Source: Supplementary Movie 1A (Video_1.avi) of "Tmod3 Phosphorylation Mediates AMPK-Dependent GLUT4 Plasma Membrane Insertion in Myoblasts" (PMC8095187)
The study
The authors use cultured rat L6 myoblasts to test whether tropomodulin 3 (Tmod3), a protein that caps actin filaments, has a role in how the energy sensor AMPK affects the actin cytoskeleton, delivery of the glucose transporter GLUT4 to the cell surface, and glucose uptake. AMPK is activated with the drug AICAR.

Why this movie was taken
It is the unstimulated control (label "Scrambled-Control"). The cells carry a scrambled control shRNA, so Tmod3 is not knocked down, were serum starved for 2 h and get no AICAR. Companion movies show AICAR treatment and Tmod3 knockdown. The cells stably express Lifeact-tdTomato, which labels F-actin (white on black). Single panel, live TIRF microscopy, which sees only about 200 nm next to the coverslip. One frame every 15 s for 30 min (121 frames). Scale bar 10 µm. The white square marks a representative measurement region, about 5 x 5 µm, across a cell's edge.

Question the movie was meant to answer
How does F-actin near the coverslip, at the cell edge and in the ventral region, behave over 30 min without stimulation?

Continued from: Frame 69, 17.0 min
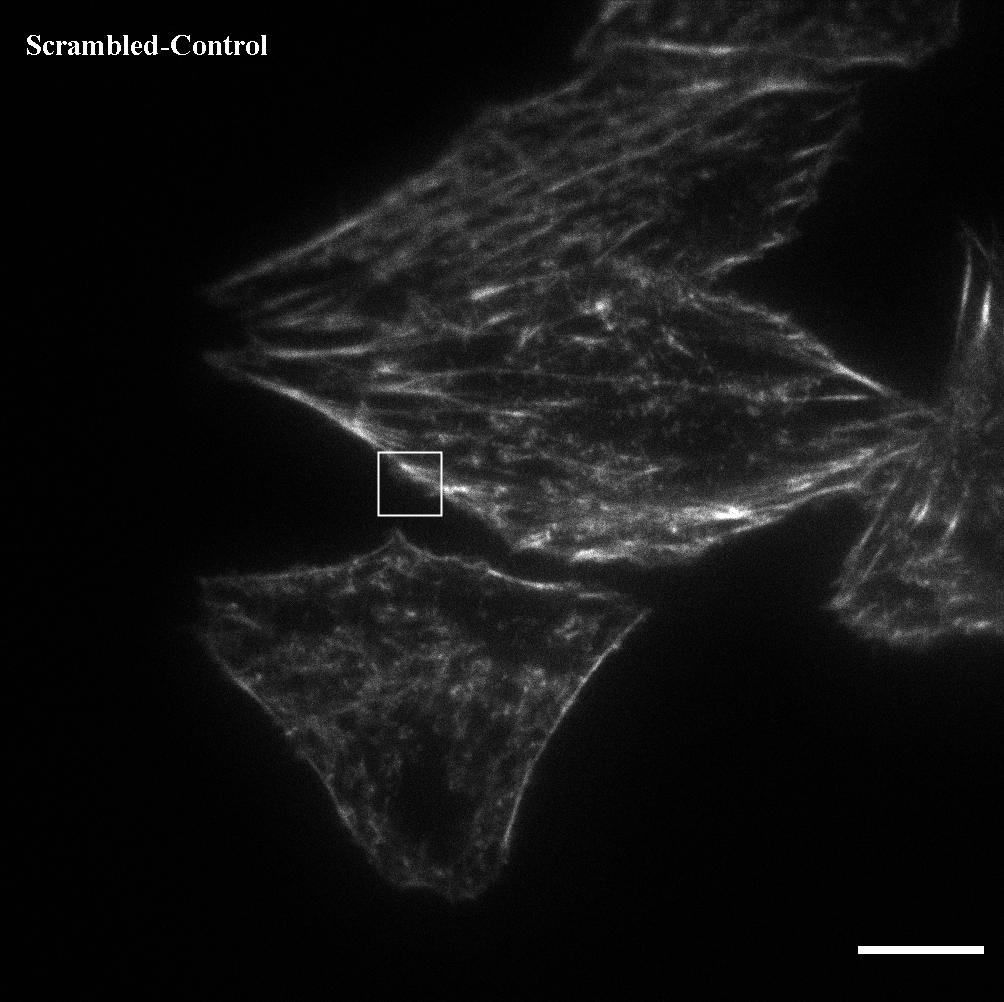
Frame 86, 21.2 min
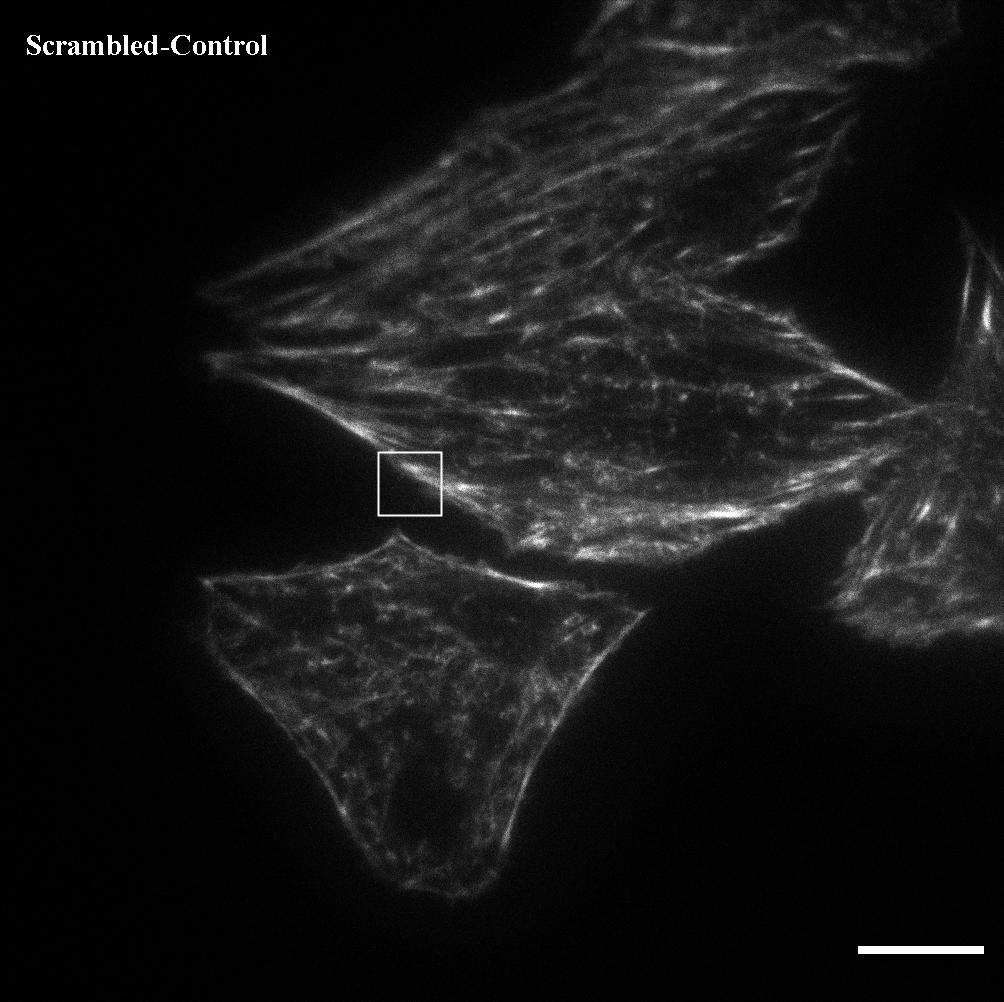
The resting myoblasts keep reinforcing actin at some edges while inner structures are dismantled. In the triangular cell, the upper point and its two arcs have now lasted at least 6 min, and the right-hand bundle stays bright. This supports an anchored protrusion under tension over a passing ruffle. The upper-left corner is also more sharply outlined, perhaps through new bundling or closer contact with the coverslip.

In the lower spindle-shaped cell, the compact focus near the upper margin has gone by 19.5 min, leaving curved filaments and short bundles nearby, so it was another temporary actin assembly. The upper central fibre now runs partly as a row of puncta. It may be losing filaments or crosslinks, or touching the TIRF layer only in places. Bundles along the bulging margin persist, so this is not uniform bleaching.

The measured edge has drawn in further, to about 1 µm inside its starting line, while its bundle is at its brightest, about one and a half times its first level relative to the field. The right-hand cell's outer upper strand has now withdrawn about 3.4 µm and keeps brightening. Both suggest contraction that concentrates actin, although myosin is not labelled.

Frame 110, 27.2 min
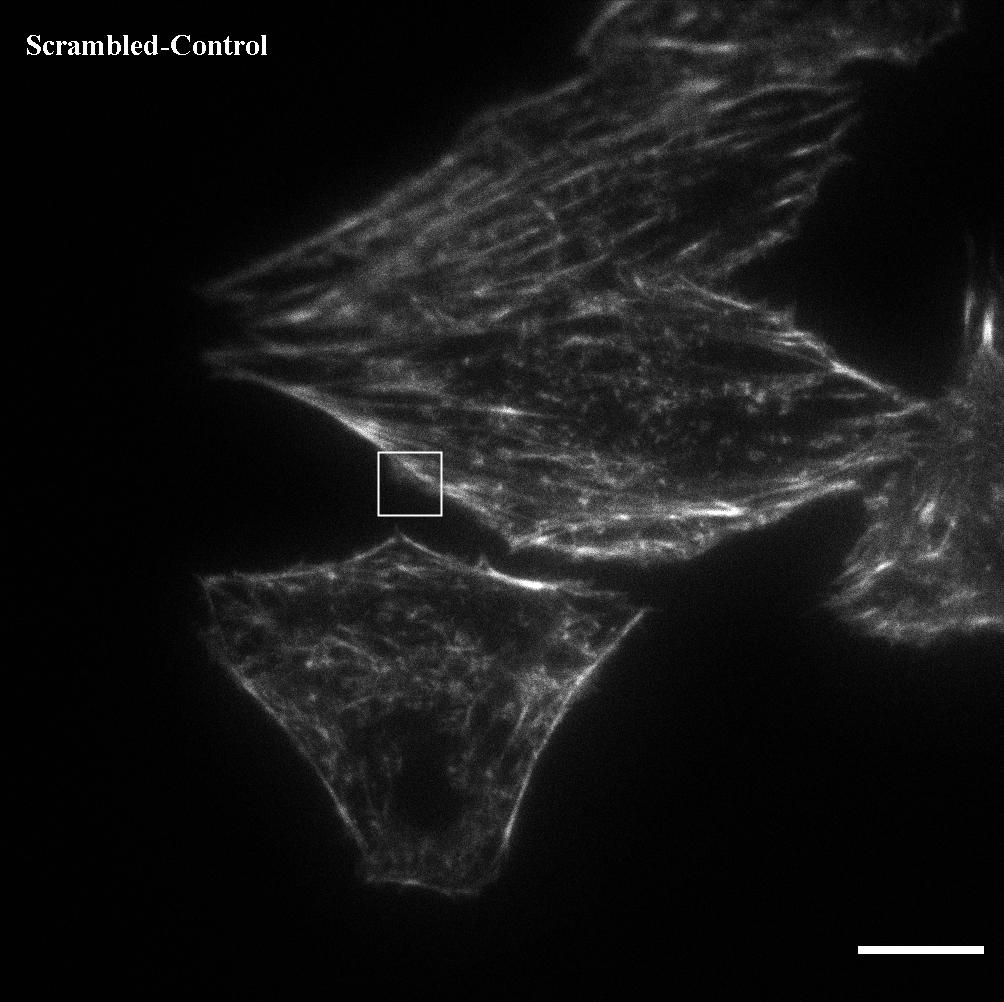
The resting myoblasts are dismantling inner cables and rebuilding parts of their edges. In the lower spindle-shaped cell, the upper central fibre was still partly traceable as a beaded row at 26.5 min, but by 27.2 min mostly scattered puncta remain there. That supports true fibre breakdown over intermittent contact with the TIRF layer, although lifting out of it is still possible. A short bright segment of the lower central fibre survives. Along the bulging margin, two bundles stand out more separately while the rim holds its place.

The triangular cell's rounded lower end has become a nearly straight edge between two corners, slightly withdrawn, as expected if myosin II tension pulled a new arc taut between adhesions. Its upper point persists, and a small spike appears beside the bright right-hand bundle from about 26.8 min, too recent to call a lasting protrusion. The right-hand cell has lost the long bundle along its left margin and formed short oblique bundles at the lower corner, and its outer upper strand is now about 4.5 µm in.

The measured edge stops moving inward and its bundle dims by about a tenth relative to the field. Signal elsewhere has not fallen, so filament loss is likelier than bleaching.

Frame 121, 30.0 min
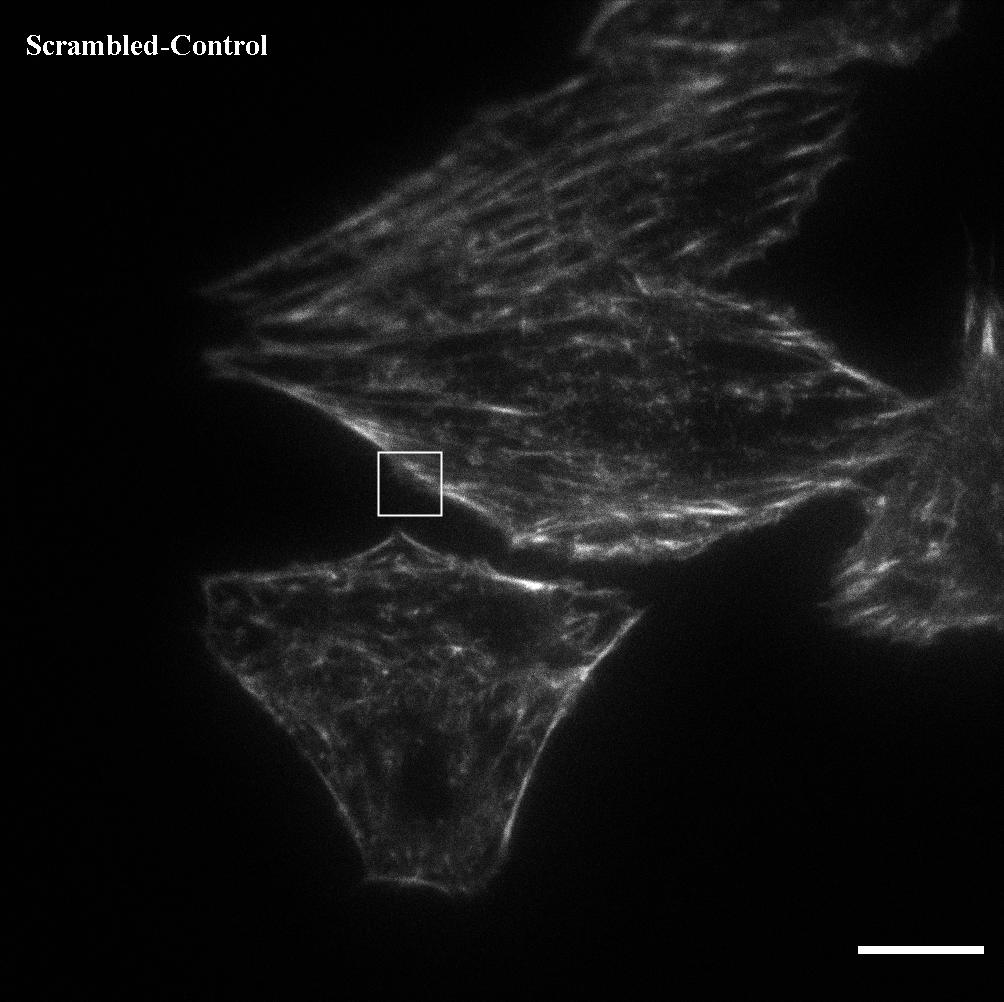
The resting myoblasts end the half hour still remodelling actin locally, with no switch to broad protrusion. In the triangular cell, the small spike beside the right-hand upper bundle has gone, so it was a brief projection. The older upper point remains, now with a second angled bundle behind it, perhaps arcs assembling or moving inward under myosin tension.

Along the lower spindle-shaped cell's bulging margin, the two bundles persist, but the outer rim is patchier and short struts come and go between them, suggesting continual cross-linking and disassembly. Puncta near its right-hand tip brighten around 29.5 min and fade within about 15 s, though all the cells dim by about a tenth then, which points partly to illumination or focus. The upper central fibre has not re-formed, making true breakdown more likely, while a short piece of the lower one survives.

The measured bundle stays in place over these last minutes and loses more actin, leaving the edge about 0.9 µm inside its starting line. The right-hand cell's outer upper strand ends about 5 µm in. Without AICAR, actin turns over, bundles weaken or re-form, and edges drift slowly inward more than they protrude.

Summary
L6 myoblasts stay spread through tensed edge bundles, probably adhesion-anchored, while a finer ventral actin mesh is continually rebuilt. This is the layer GLUT4 vesicles must pass, though the movie shows no GLUT4. In the first 2 min the bundles held while puncta and thin links came and went, some in under a minute. By 6.2 min the triangular cell's upper bundle had thinned and broken in its middle. A dense tuft between the spindle-shaped cells formed by 10 min, loosened, broke into compact foci by about 13.8 min and was gone by 17 min apart from one focus, lost by 19.5 min. By 15–17 min the triangular cell had rebuilt its upper edge as two arcs meeting at a lasting point, and its lower end advanced about 0.8 µm by 20 min before flattening. The upper spindle-shaped cell, aligned at the start, became meshier and then regained parallel fibres. The lower spindle-shaped cell's central fibres weakened gradually and its upper one was mostly puncta by 27.2 min. The right-hand cell retracted its upper extension throughout. Bundles probably differ from mesh in crosslinking and myosin tension.

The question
Unstimulated myoblasts keep their F-actin active but organised: ventral puncta and mesh turn over within seconds to minutes, while edge bundles last longer and can weaken or re-form. The measured edge keeps a bundle and never protrudes. It creeps inward by about 0.3 µm by 6 min, 0.6 µm by 12 min and 1 µm by 21–22 min, then stops. Its bundle brightens to about one and a half times its first level relative to the field by 21 min, then loses part of that gain. Resting edges are therefore not fixed, and slow retraction belongs to the baseline. Brightness of all the cells dips together about every 2 min and recovers, with no lasting fall over 30 min, so brief field-wide dimming is not F-actin loss. The movie answers the question partly. It describes this field well, but Lifeact does not measure subunit flux, one field is a small sample, and neither AICAR's effect nor Tmod3's role can be judged from it.

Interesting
The right-hand cell's outer upper strand moves inward about 5 µm in 30 min and more than doubles in brightness relative to the field. Faint threads remain beyond it at 30.0 min. Meanwhile the long bundle on that cell's left margin breaks up after about 21 min and short oblique bundles form at its lower corner. This suggests myosin-driven retraction that compacts actin and leaves retraction fibres. I am sure of the inward movement, less of the mechanism, because the cell is cut off by the field. Blebbistatin and a wider field with a membrane marker would test it.

The triangular cell's lasting point grew from its flexible projection: the projection became one side of a closed outline by about 11 min, and the outline became the point by 15.2 min with its tip in nearly the same place. The projection may have marked or seeded an adhesion site. The continuity is visible; the adhesion is a guess. Paxillin imaging with faster frames would test it.

The measured bundle gained actin while the edge drew in and lost actin once it stopped. Contraction may gather filaments into the bundle; in other cells, contractile arcs fuse into thicker bundles as they move inward [PMC4714978]. One edge cannot separate cause from coincidence. A myosin II label and traction-force imaging over many edges would test it.

